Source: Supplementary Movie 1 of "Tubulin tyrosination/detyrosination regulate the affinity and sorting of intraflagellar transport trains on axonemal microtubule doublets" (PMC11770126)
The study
The authors ask whether tubulin tyrosination and detyrosination affect intraflagellar transport (IFT) trains in Chlamydomonas cilia. In one assay, a micropipette delivers a tiny detergent shot to strip the ciliary membrane, so that released IFT trains can be watched on microtubules polymerized in vitro on a coverslip.

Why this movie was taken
It is a test of the delivery method. Dilute rhodamine (fluorescent dye) is ejected from a capillary over the microtubules. In the assay, the capillary opening is about 2 µm wide and sits about 10-20 µm above the glass. Single greyscale panel, TIRF microscopy; the thin straight lines are microtubules made from porcine brain tubulin (label not stated for this movie; rhodamine-labelled tubulin is described in the methods). Whether cells are present is not stated, and the blurred glows and bright spots are not identified. Printed clock from -2.000 s to +2.000 s, 101 frames (about 40 ms apart); time zero is presumably the ejection. Scale bar 5 µm.

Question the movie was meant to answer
How does the ejected liquid spread over the field, and how, if at all, does it affect the microtubules there?

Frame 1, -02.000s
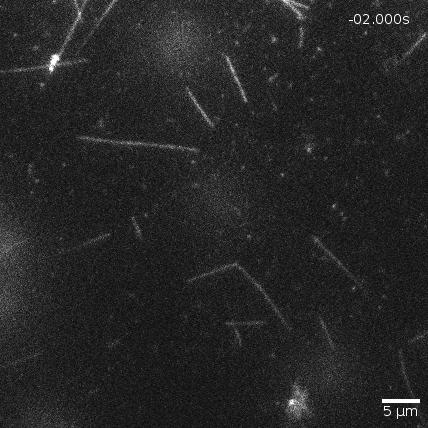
Microtubules assembled from porcine brain tubulin lie on the coverslip, standing in for the axonemal tracks on which kinesin-2 and dynein-2 carry IFT trains inside a cilium. In the full assay, a brief detergent shot strips the ciliary membrane so that released trains can meet these tracks. Here dilute rhodamine replaces the detergent, to test whether a shot from a capillary reaches the surface evenly and clears quickly, and whether its flow bends, drags or detaches the filaments. Any of these could be mistaken for, or disrupt, train movement.

Two seconds before time zero, the microtubules are sharply resolved along their lengths, from about 3 to 15 µm, which suggests that they are held close to the glass, within the thin TIRF excitation layer. Most are straight, as expected of stiff polymers, and they point in many directions, so no flow alignment is evident. One sharp angle is probably two filaments meeting, though a kinked or broken one would look similar. The brightest strands may be bundles, and the small spots may be short polymers or tubulin aggregates. The broad glows are unidentified: out-of-focus material or a little leaked dye could explain them. The background between filaments is low, so no dye plume is evident yet.

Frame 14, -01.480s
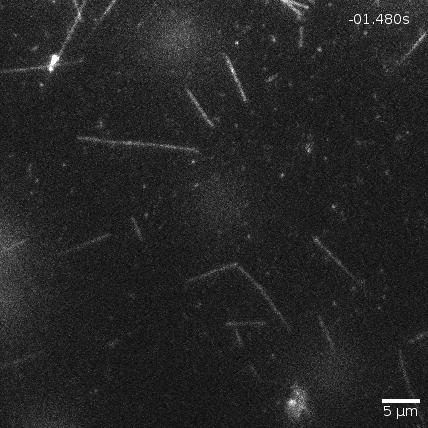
The microtubules stay anchored through this half second, giving a baseline before the shot. The long filament, the short pair beside it and the angled pair keep their positions, orientations and lengths, so no flow strong enough to drag them is evident. Their constant length says little about stability: growth at typical in vitro rates of about 1-2 µm per minute would add only some 0.02 µm in this time.

Attachment is probably uneven. The lower stretch of one strand near the bright clump is fainter now, and the clump-like body near the scale bar changes shape slightly. Thermal motion of loosely held parts in and out of the TIRF layer could explain both, though noise contributes.

The broad glows stay in place. Small dye molecules would spread across tens of micrometres in this time, and one capillary would hardly leak at several separate sites, so out-of-focus objects now seem likelier than leaked rhodamine. No plume has appeared.

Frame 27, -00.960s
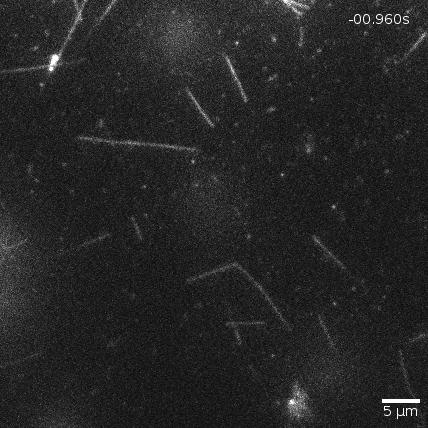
The bound microtubules still hold their places before the shot, while a loose population moves near the glass. A rod about 4 µm long appears in the previously dark area at about -1.32 s and has lost its rod shape by -1.20 s. It is probably a free short microtubule: thermal motion could carry one this size through the roughly 0.1-0.2 µm TIRF layer in tens of milliseconds. Another short fragment, near the lower end of the short pair, becomes clear by about -1.04 s and remains, perhaps settling on the surface.

The lower end of the filament to the right of the angled pair has faded, and the longer arm of that pair looks slightly bent. Both fit partly tethered polymers fluctuating thermally. Disassembly would need to remove microns within half a second, which is less likely.

Above the glass, one object is far from passive. A bright glow enters along the upper field edge at -1.44 s, moves about 9 µm along it in 40 ms, then slows and fades by about -1.28 s, while the other glows barely move. Roughly 200 µm/s is far too fast for diffusion of a micrometre-scale body. With no dye plume and no shared motion, a swimming cell or a brief local flow is likelier than ejection, though neither can be identified.

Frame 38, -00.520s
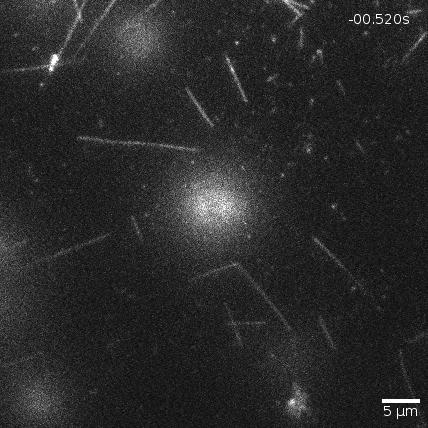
Fluid near the glass is disturbed first, and dye then probably begins to leave the capillary. From -0.72 s, short fragments and loose filament ends enter the TIRF layer together, several times more per frame than before, with many of the clearest around and beyond the short pair. In the next 80 ms the upper glow jumps about 5 µm. A pressure pulse or a small tip movement could do both.

The faint central glow then brightens in place from about -0.60 s, becoming the brightest broad signal by -0.52 s, as expected if its earlier trace was the dye-filled tip seen out of focus; I had read it as floating material. A capillary lowered toward the glass, or an object sinking into view, could look similar. If this is ejection, it precedes time zero, which may mark another step. Rhodamine would diffuse roughly 10 µm in 0.1 s, so a compact glow suggests a recently started or continuously fed source.

Several other glows shift in the same general direction as the upper one, rather than radially outward.

The surface microtubules keep their places. Faded ends of the filament beside the angled pair and of the strand farther left are visible again. Thermal fluctuation would explain this, as would loose ends pressed down by the disturbance; disassembly would not.

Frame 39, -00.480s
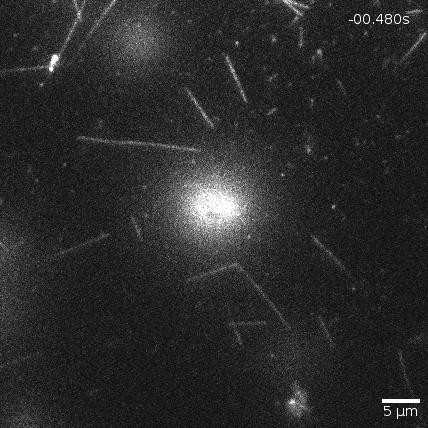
Dye is probably being released faster now. The central glow brightens sharply within 40 ms, enough to saturate its core, while its centre stays in place and a faint halo reaches the tip of the long filament and the apex of the angled pair. Free rhodamine would diffuse about 8 µm in this time, so a bright core only 6-8 µm across points to a continuously fed source. Its slightly elongated shape may reflect a tilted tip. A dye-filled tip moving closer to the glass could also brighten it, without ejection.

The other glows do not spread outward from this source: the upper one shifts slightly toward it, and the lower-left one dims and moves toward the field edge. Bulk drift or tip movement still fits better than radial outflow.

The microtubules nearest the glow keep their positions and angles, so any flow at the glass is too weak to drag them. The lower end of the filament beside the angled pair fades again, as in earlier thermal fluctuations, and a short rod above the glow becomes sharper, probably as it approaches the surface.

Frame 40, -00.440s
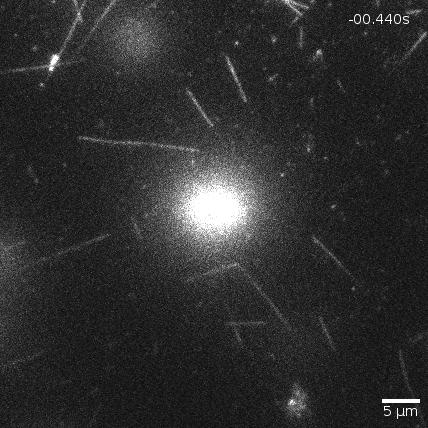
Dye output probably keeps rising. The central glow brightens again while staying nearly in place, its saturated core now about 7 × 5.5 µm and its halo about 20 µm across. Saturation exaggerates the apparent growth of the core, so this alone does not measure how fast a front advances. A bright centre with fading edges fits continued feeding balanced by diffusion. Whether dye has reached the glass is unclear, since stray excitation could also light dye above the TIRF layer.

The microtubules beneath the halo stay attached. The angled pair and the tip of the long filament keep their positions, and the pair's weaker contrast near the apex probably reflects the raised background rather than loss of polymer. The upper glow now shifts slightly away from the source, reversing its last step, so sustained outflow is still not shown.

The short rod above the glow has vanished, so it was probably passing through the TIRF layer rather than settling, as the previous note might suggest.

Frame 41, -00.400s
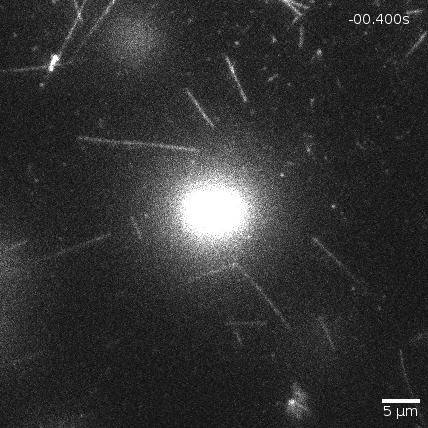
The source probably keeps feeding dye. The central glow brightens, its saturated core reaching about 9 × 7 µm, while the halo rises on all sides and its centre shifts only about 0.4 µm toward the angled pair. This nearly symmetric growth fits dye diffusing from an opening that is fixed or almost so, rather than being swept sideways by a stream, although blur from dye or a tip 10-20 µm above the focal plane could also make a round halo.

The nearby microtubules do not bend away from the source: the long filament's tip and both arms of the angled pair hold their positions. Liquid is nearly still right at a solid wall, so filaments bound within a fraction of a micrometre of the glass should feel only weak drag. Any directly beneath the saturated core cannot be assessed.

The lower end of the filament beside the angled pair is visible again, another reversal that fits thermal fluctuation. The upper glow barely moves, so bulk outflow is still not evident.

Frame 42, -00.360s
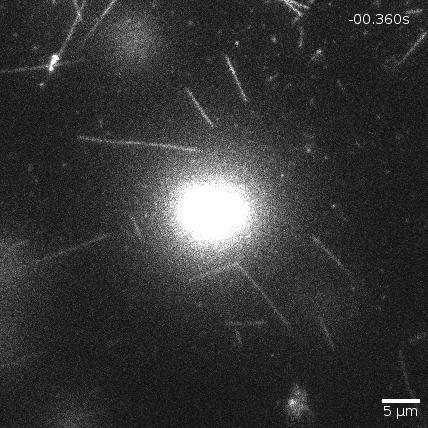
The source probably continues to feed dye. The saturated core grows from about 9 × 7 µm to 10 × 8.5 µm, gaining slightly more on its lower side, toward the angled pair, while the halo rises around it. The halo's centre creeps only about 0.2 µm that way, less than in the last step. A slightly tilted opening, tip movement or weak flow could skew the dye, but shifts this small do not establish a stream. The core edge marks only where the signal saturates, so its advance is not a flow speed.

The microtubules closest to the source do not follow this growth. The long filament's tip and the angled pair's apex stay in place, and the pair's shorter arm mainly loses contrast against the brighter background. Away from the core, the filament beside the pair fades again at its lower end while the far-left strand shows more of its length, consistent with loosely tethered ends fluctuating. The upper glow barely moves, so outward bulk flow is still not evident.

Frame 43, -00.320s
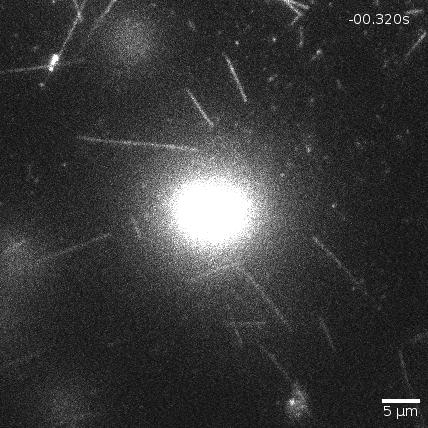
The dye source is probably approaching a balance between supply and diffusion. The saturated core barely grows, by roughly half a micrometre in width, after gaining about 1-2 µm in the previous step, while the halo rises slightly. A steadily fed small opening would give this slowing, as the dye nearest it levels off first; a plateau in ejection would look similar. The downward skew I noted last time does not continue, so it gives little evidence for a directed stream.

The long filament and both arms of the angled pair stay in place as the pair's apex fades into the brighter background. Farther away, a filament about 7 µm long appears within 40 ms, leading to the clump near the scale bar. Polymerization is far too slow for this, so a microtubule already there, perhaps tethered to the clump, probably swung into the TIRF layer. Thermal motion is enough to explain it; weak flow cannot be excluded, but the bound filaments show no matching displacement.

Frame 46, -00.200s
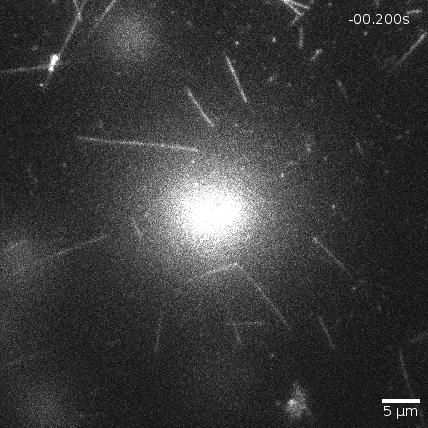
Dye supply has probably passed its peak, and diffusion now thins the rhodamine faster than the capillary replaces it. The saturated core changes little at first, then shrinks from about 10 × 8.5 µm to 8 × 6 µm by -0.20 s, becoming grainy as it leaves saturation. Dye 6-8 µm from the centre is brightest at -0.28 s, while dye 12-14 µm away is still rising at -0.20 s, as expected of material spreading outward. The slowing I read as a supply-diffusion balance was therefore more likely the approach to a brief peak. The core persists although free rhodamine would spread some 14 µm in this time, so output probably tapers rather than stops outright; a tip withdrawing from the glass could contribute.

The fading glare shows the long filament's tip and the angled pair's apex unmoved, so dye exposure has neither displaced nor visibly broken them. The filament beside the clump vanishes within 40 ms, so it was probably a loosely held polymer crossing the TIRF layer. Another microtubule, about 5 µm long, appears below and to one side of the angled pair at -0.28 s and keeps its place and angle over the next 80 ms. Polymerization is far too slow to make it, so a free microtubule has probably landed there, by chance or helped by the shot.

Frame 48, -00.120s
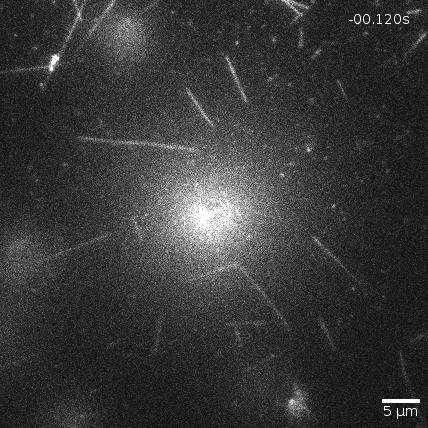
Rhodamine is now clearing from around the source, probably because ejection is tapering off and diffusion carries the dye away. Over 80 ms the saturated core breaks up steadily into a grainy patch a few micrometres wide, while the halo 14-16 µm out still brightens slightly. The dye is therefore flattening and spreading outward, not moving off as a plume. Its fall with distance is gentler too, dropping to about a third every 6 µm, against every 3 µm early in the pulse. Free dye would spread about 11 µm in this time, so the remaining central peak suggests residual leakage or dye still inside the tip. The brightest spot sits nearly 1 µm off its earlier centre, too little to establish flow given the noise.

The long filament and angled pair reappear from the glare in their original positions, strengthening the case that the shot leaves surface-bound microtubules in place. The filament beside the pair regains its lower end, again fitting thermal fluctuation. The lower-left glow moves about 3-4 µm, mostly sideways relative to the source, while the upper one barely moves; independent drift fits this better than radial outflow.

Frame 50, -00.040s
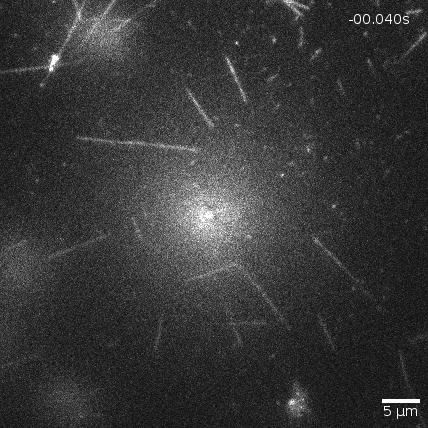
The rhodamine pulse continues to decay, probably because diffusion is spreading the dye while little more leaves the capillary. Across both steps the bright centre dims, leaving a core about 2-3 µm wide on a broad, weaker halo. Free dye would spread about 11 µm in 80 ms, so this core must be resupplied or held in place. Residual leakage or dye inside the tip could do this, but a tip 10-20 µm above the glass should look more blurred, so a lower tip or dye stuck to the surface is also possible. If the glow is the ejected dye, the pulse has risen and largely faded before clock zero, so zero does not mark its onset.

The long filament and angled pair remain in place as the glare lifts, with no sign of flow drag or breakage. The filament to the right of the source shows about 3-4 µm more of its far end, probably a loose end entering the TIRF layer. The out-of-focus glows drift in different directions, against shared outflow.

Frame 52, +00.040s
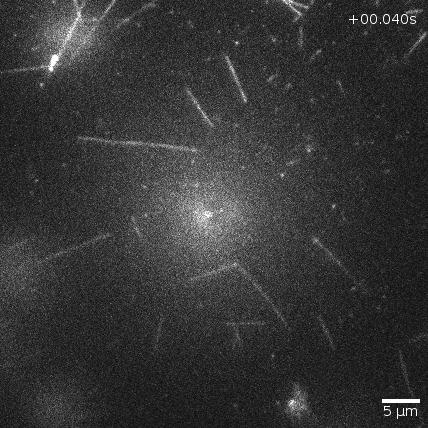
The rhodamine pulse keeps fading through time zero with no new burst, so zero does not mark the onset of this glow. The halo weakens gradually while its centre stays put, as expected if diffusion is diluting a dwindling supply. The core has shrunk to a grainy spot about 2 µm wide. That is small for a tip 10-20 µm above the glass, so it is probably dye or tubulin stuck near the surface, though a lower tip is possible. Small spots beside it also become clearer, probably surface particles emerging from the glare.

The angled pair regains contrast at its apex, in its original place, and the long filament is still unmoved, so neither shows lasting displacement. The filament right of the source loses its far end again, as thermal fluctuation would cause. The upper glow moves about 4 µm, largely sideways to the source, while the two lower glows shift in the same general direction by unequal amounts, under 1 µm and about 2-3 µm. That suggests weak, uneven drift above the glass, not radial outflow.

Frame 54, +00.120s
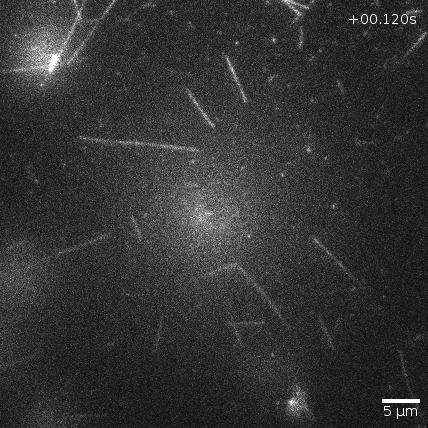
The rhodamine pulse is past its half-way point but not spent, probably because the capillary now supplies too little dye to offset diffusion. The signal 2-6 µm from the source falls by about a fifth in 80 ms, to roughly a third of its peak, while dye farther out fades more slowly and the halo stays centred. The compact centre dims into a short, faint streak without moving, so dye leaving a stuck particle fits as well as residual dye at the tip.

The long filament and the apex of the angled pair hold their positions, so the surface tracks still show no drag. The pair's shorter arm loses about 2-3 µm of its outer end while the filament right of the source regains its far end. Near the upper clump, a strand shows several more micrometres within 40 ms, too fast for polymerization, so it is probably a tethered microtubule swinging toward the glass.

The upper glow drifts about 4 µm, again largely sideways to the source, which still argues against radial outflow.

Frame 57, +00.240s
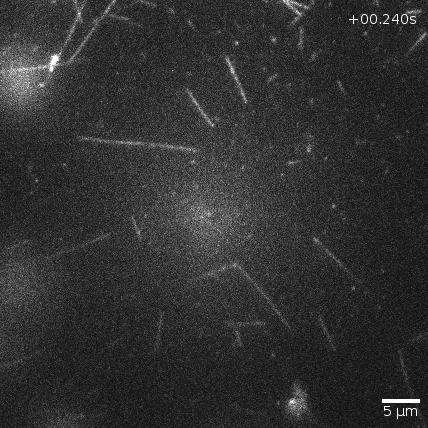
The rhodamine keeps decaying at much the same pace rather than entering a separate slow tail. Within 2-6 µm of the source the signal drops by about a quarter over these 120 ms, and the compact centre is reduced to a few faint specks, while the halo stays centred. Free dye would spread about 14 µm in this time, so a decay this gradual suggests that a little dye still leaks from the tip. Out-of-focus dye also contributes, so the halo need not mean that dye lingers at the microtubules.

The long filament and the inner part of both arms of the angled pair hold their places. The shorter arm's outer end returns only faintly, at about half its pre-shot brightness. That end has probably lifted partly out of the TIRF layer; loss of polymer is not excluded, but the arm's line can still be followed. A rod about 1.5-2 µm long appears to the right of the source, probably a free microtubule fragment reaching the TIRF layer.

The upper glow keeps travelling, about 4-5 µm in successive steps, sideways and slightly nearer the source; the lower-left glow shifts about 2 µm similarly. This strengthens the case for weak bulk drift above the glass, which the bound filaments do not follow.

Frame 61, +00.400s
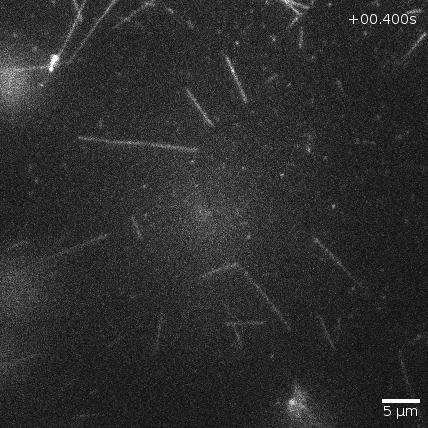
The rhodamine keeps draining at a steady fractional rate. The specks at its centre blur into a weak, soft patch and the signal close to the source falls by nearly a third over 160 ms, without moving to one side. Free dye would spread roughly 16 µm in that time, so the persistent centre still fits residual leakage or dye inside an out-of-focus tip.

The long filament, the short pair and the apex of the angled pair remain in place; the outer end of the pair's shorter arm stays faint. The rod to the right of the source is gone within 40 ms, supporting a free fragment passing through the TIRF layer. A strand near the upper clump appears within the last 40 ms, again probably a loosely held microtubule swinging toward the glass.

The upper glow now shifts about 1.5 µm away from the source while the lower-left glow barely moves, which weakens the steady shared drift I suggested. A diffuse glow also appears around the clump near the scale bar by +0.36 s. A local peak nearly 30 µm from the source is unlikely to be arriving dye; suspended material drifting in is more plausible.

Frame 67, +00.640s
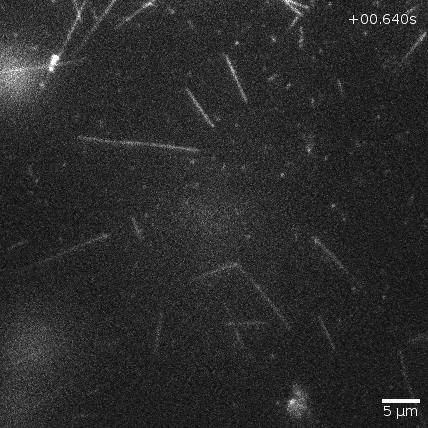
The rhodamine pulse is nearing its end but has become very broad. The signal near the source falls by over a third in 240 ms, the soft central patch flattens, and a faint haze remains at least 25 µm across, roughly centred on the source. That breadth is what diffusion should leave behind, while the weak central rise suggests a trace of leakage or dye held in a tip above the focal plane. Losing the centre faster than the edges fits a supply running out rather than a stream carrying dye away.

The long filament, the short pair and the apex of the angled pair keep their positions as the background falls. The far-left strand shortens and lengthens repeatedly, ending with more of its length visible; that is too fast for polymerization and fits a loosely held end moving through the TIRF layer.

The lower-left glow moves about 6-8 µm, mostly in the last 120 ms and largely sideways to the source, while the upper glow shifts only about 1-2 µm. Such unequal motion, with dye output nearly finished, points to independently moving suspended material rather than ejection flow. The diffuse haze beside the scale-bar clump has also shrunk back.

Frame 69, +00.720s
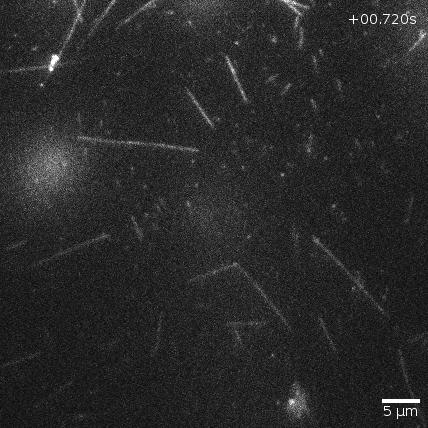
A second disturbance sweeps the liquid above the glass at about +0.68 s, and the bound microtubules stay put. The upper-left glow, nearly still before, travels about 13 µm in 80 ms, roughly 9-10 µm of it in the first 40 ms. The lower-left glow vanishes at once, and others enter along the upper edge. At the same moment small spots and short rods appear across the field, many times more per frame than just before, and a short strand begins to show across the outer end of the long filament. Loose polymers have probably been carried or swung into the TIRF layer.

The dye haze also thins at all distances by about a quarter within 40 ms, against some 6% per frame before, while the bound filaments do not dim. So this is probably a real flow that flushes dye away, not a change in focus or illumination. Release of pressure or movement of the capillary could cause it, though neither is seen. Swimming *Chlamydomonas* could explain a single fast glow, but not the coincident flush and fragments. The weak central glow that remains in place is probably dye in or near the tip.

The long filament and the apex of the angled pair hold their positions. The filament right of the source shows about 5 µm more of its far end, too fast for polymerization, so a loose end probably moved into the TIRF layer.

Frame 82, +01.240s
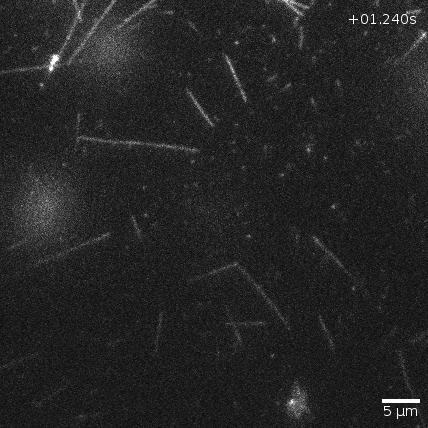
The surge above the glass has probably died away on one side, but not everywhere. The left glow slows steadily, from a few tens of µm/s just after the last frame to a few µm/s, covering about 5-6 µm in total. The upper glow first creeps, then travels at roughly 55-65 µm/s along a different course. A single bulk surge therefore does not explain all the later motion; local flows at different heights could, as could independently swimming cells, though nothing here identifies them.

The dye haze is back to its pre-shot level by about +0.96 s, and the central glow then fades further without shifting, as expected if the last rhodamine in or near the tip is draining away.

The long filament, the short pair and the angled pair's apex still hold their places, and the outer end of the pair's shorter arm stays faint. The filament right of the source loses its far end, regains it, then loses it again, so that end had not settled. A strand beside the upper clump loses its lower reach and regains it by +1.08 s, and the short strand crossing the end of the long filament brightens and dims. Both fit loose microtubules moving in the TIRF layer rather than growing.

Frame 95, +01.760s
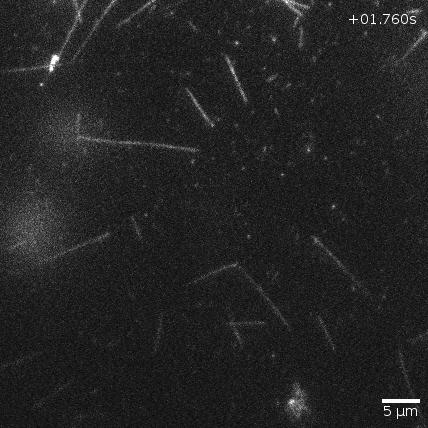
The rhodamine pulse is effectively over: the central halo has sunk into the background without moving aside, consistent with the last dye in or near the tip dispersing. About two seconds after it first brightened, the site shows no lasting dye patch on the glass.

Above the surface, the liquid is probably settling. The upper glow slows from about 40 to 15 µm/s over roughly 11 µm, dimming as it goes, while the left glow creeps about 3-4 µm in a similar direction. Gradual slowing and a shared heading favour particles carried by a decaying flow over steadily swimming cells, though cells that slow or turn remain possible. A broad haze crosses the far side at about +1.60 s and is largely gone by +1.76 s, so some fast motion persists there.

The long filament, short pair and angled pair stay attached. The small strand crossing the long filament's end fades and returns, and the filament right of the source regains its far end, as expected of loosely held polymers fluctuating thermally.

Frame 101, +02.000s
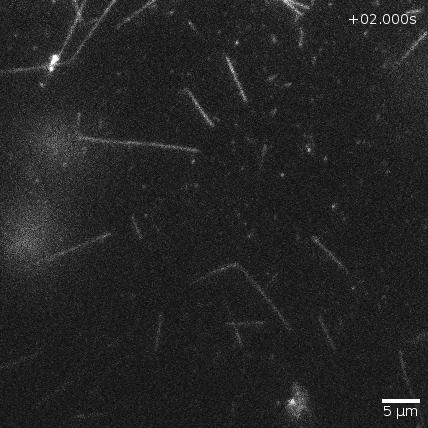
The assay surface ends the test quiet: no rhodamine glow remains above background at the source, not even the faint one present before the shot, so the dye in or near the tip has gone or the tip has moved away. The tracks still hold their places. The two glows near the long filament's outer end creep only about 1-2 µm each in a similar direction over 240 ms. Their slow shared motion supports particles carried by a dying flow over swimming cells, though neither is identified. A rod about 2 µm long appears near the source by +1.84 s and is gone by +1.92 s, probably a free fragment crossing the TIRF layer, while the filament right of the source again loses its far end.

Across the movie, the dye formed a compact, nearly symmetric pulse that peaked about 0.3 s before clock zero, spread outward and cleared without a travelling plume. The long filament, the short pair and the angled pair's apex stayed within about 0.1 µm of where they began, neither dragged nor visibly broken. Only the outer 2-3 µm of the pair's shorter arm changed lastingly, ending at about half its starting brightness. The test cannot show how much dye reached the glass, or how detergent would affect microtubules or the motors on them.

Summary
Porcine microtubules bound to glass stand in for the axonemal tracks on which kinesin-2 and dynein-2 carry IFT trains; this movie tests only the delivery step. From -2.0 to about -0.76 s, most tracks hold still while loose ends and short fragments fluctuate through the thin TIRF layer. At -0.72 s a burst of fragments enters the layer and an out-of-focus glow jumps. Then a glow, probably rhodamine leaving the capillary, brightens from -0.60 s, saturates by -0.48 s and peaks near -0.3 s. Its compact, nearly round shape suggests a fed source from which dye diffuses away. The core breaks up by -0.12 s and the signal near the source decays gradually, falling to about a third every 0.3-0.5 s.

At +0.68 s a second burst of fragments and fast glow motion coincides with a sudden thinning of the dye haze, which is back to its pre-shot level by about +0.96 s. By about +1.76 s even the faint pre-shot glow is lost. The pulse therefore rises and largely fades before clock zero. The long filament, short pair and the apex of the angled pair keep their positions from start to finish.

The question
The movie answers this largely. Dye spreads around one site without a travelling plume. It peaks at -0.28 s some 6-8 µm out but 0.1-0.2 s later beyond 14 µm, reaching a halo about 30 µm wide, as outward diffusion would give. Its fall with distance becomes gentler, to about a third every 3 µm at -0.48 s and every 6 µm at -0.12 s. The surface response is clearer: comparing -2.000 with +2.000 s, the main bound microtubules move by less than about 0.1 µm and are neither dragged, reoriented nor visibly broken, though those beneath the saturated core could not be assessed. The exception is the outer 2-3 µm of the angled pair's shorter arm, which ends at about half its starting brightness and so has probably lifted partly off the glass. The halo's centre lies about 0.5 µm from its peak position by -0.120 s and about 1 µm by +0.040 s, which could reflect tip movement or weak flow. Out-of-focus dye and saturation prevent measuring concentration or flow speed at the glass. Effects of detergent are not tested.

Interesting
1. Loose polymers respond where bound ones do not. Fragments and loose ends enter the TIRF layer in two bursts, at -0.72 s just before the dye and at +0.68 s, several times more per frame than otherwise; bound filaments keep their sharpness, so refocusing is unlikely. The bursts may be pressure on and off, or capillary movement. A microtubule about 5 µm long also lands below the angled pair at -0.28 s and remains. Confidence in the bursts and the landing is high, in their cause low. Record the pressure trigger and count landings with and without ejection.

2. The angled pair keeps its sharp apex for four seconds while its shorter arm's outer end fades during the decay and never fully recovers. This could be a kinked, damaged lattice or two polymers meeting at their ends, with one end loosened by the shot or by chance. Confidence in the stable angle and the fading is high, in the cause low. Polarity marking or electron microscopy, and repeated shots, could distinguish these.

3. Out-of-focus objects move at very different speeds, up to about 200 µm/s, and one does so at -1.4 s, before any dye. They look much like the blurred, autofluorescent *Chlamydomonas* bodies in the paper's cell-containing movie, so they may be cells that swim or are carried by flow; particles remain possible. Confidence is low. Image chlorophyll separately, and repeat without cells or with inert beads.

4. In the paper's detergent movie the shot marker is shown from about -0.56 to -0.08 s on its own clock, much like the rise and peak of dye here. Clock zero therefore probably marks the end of the shot, not its start. Confidence is moderate.

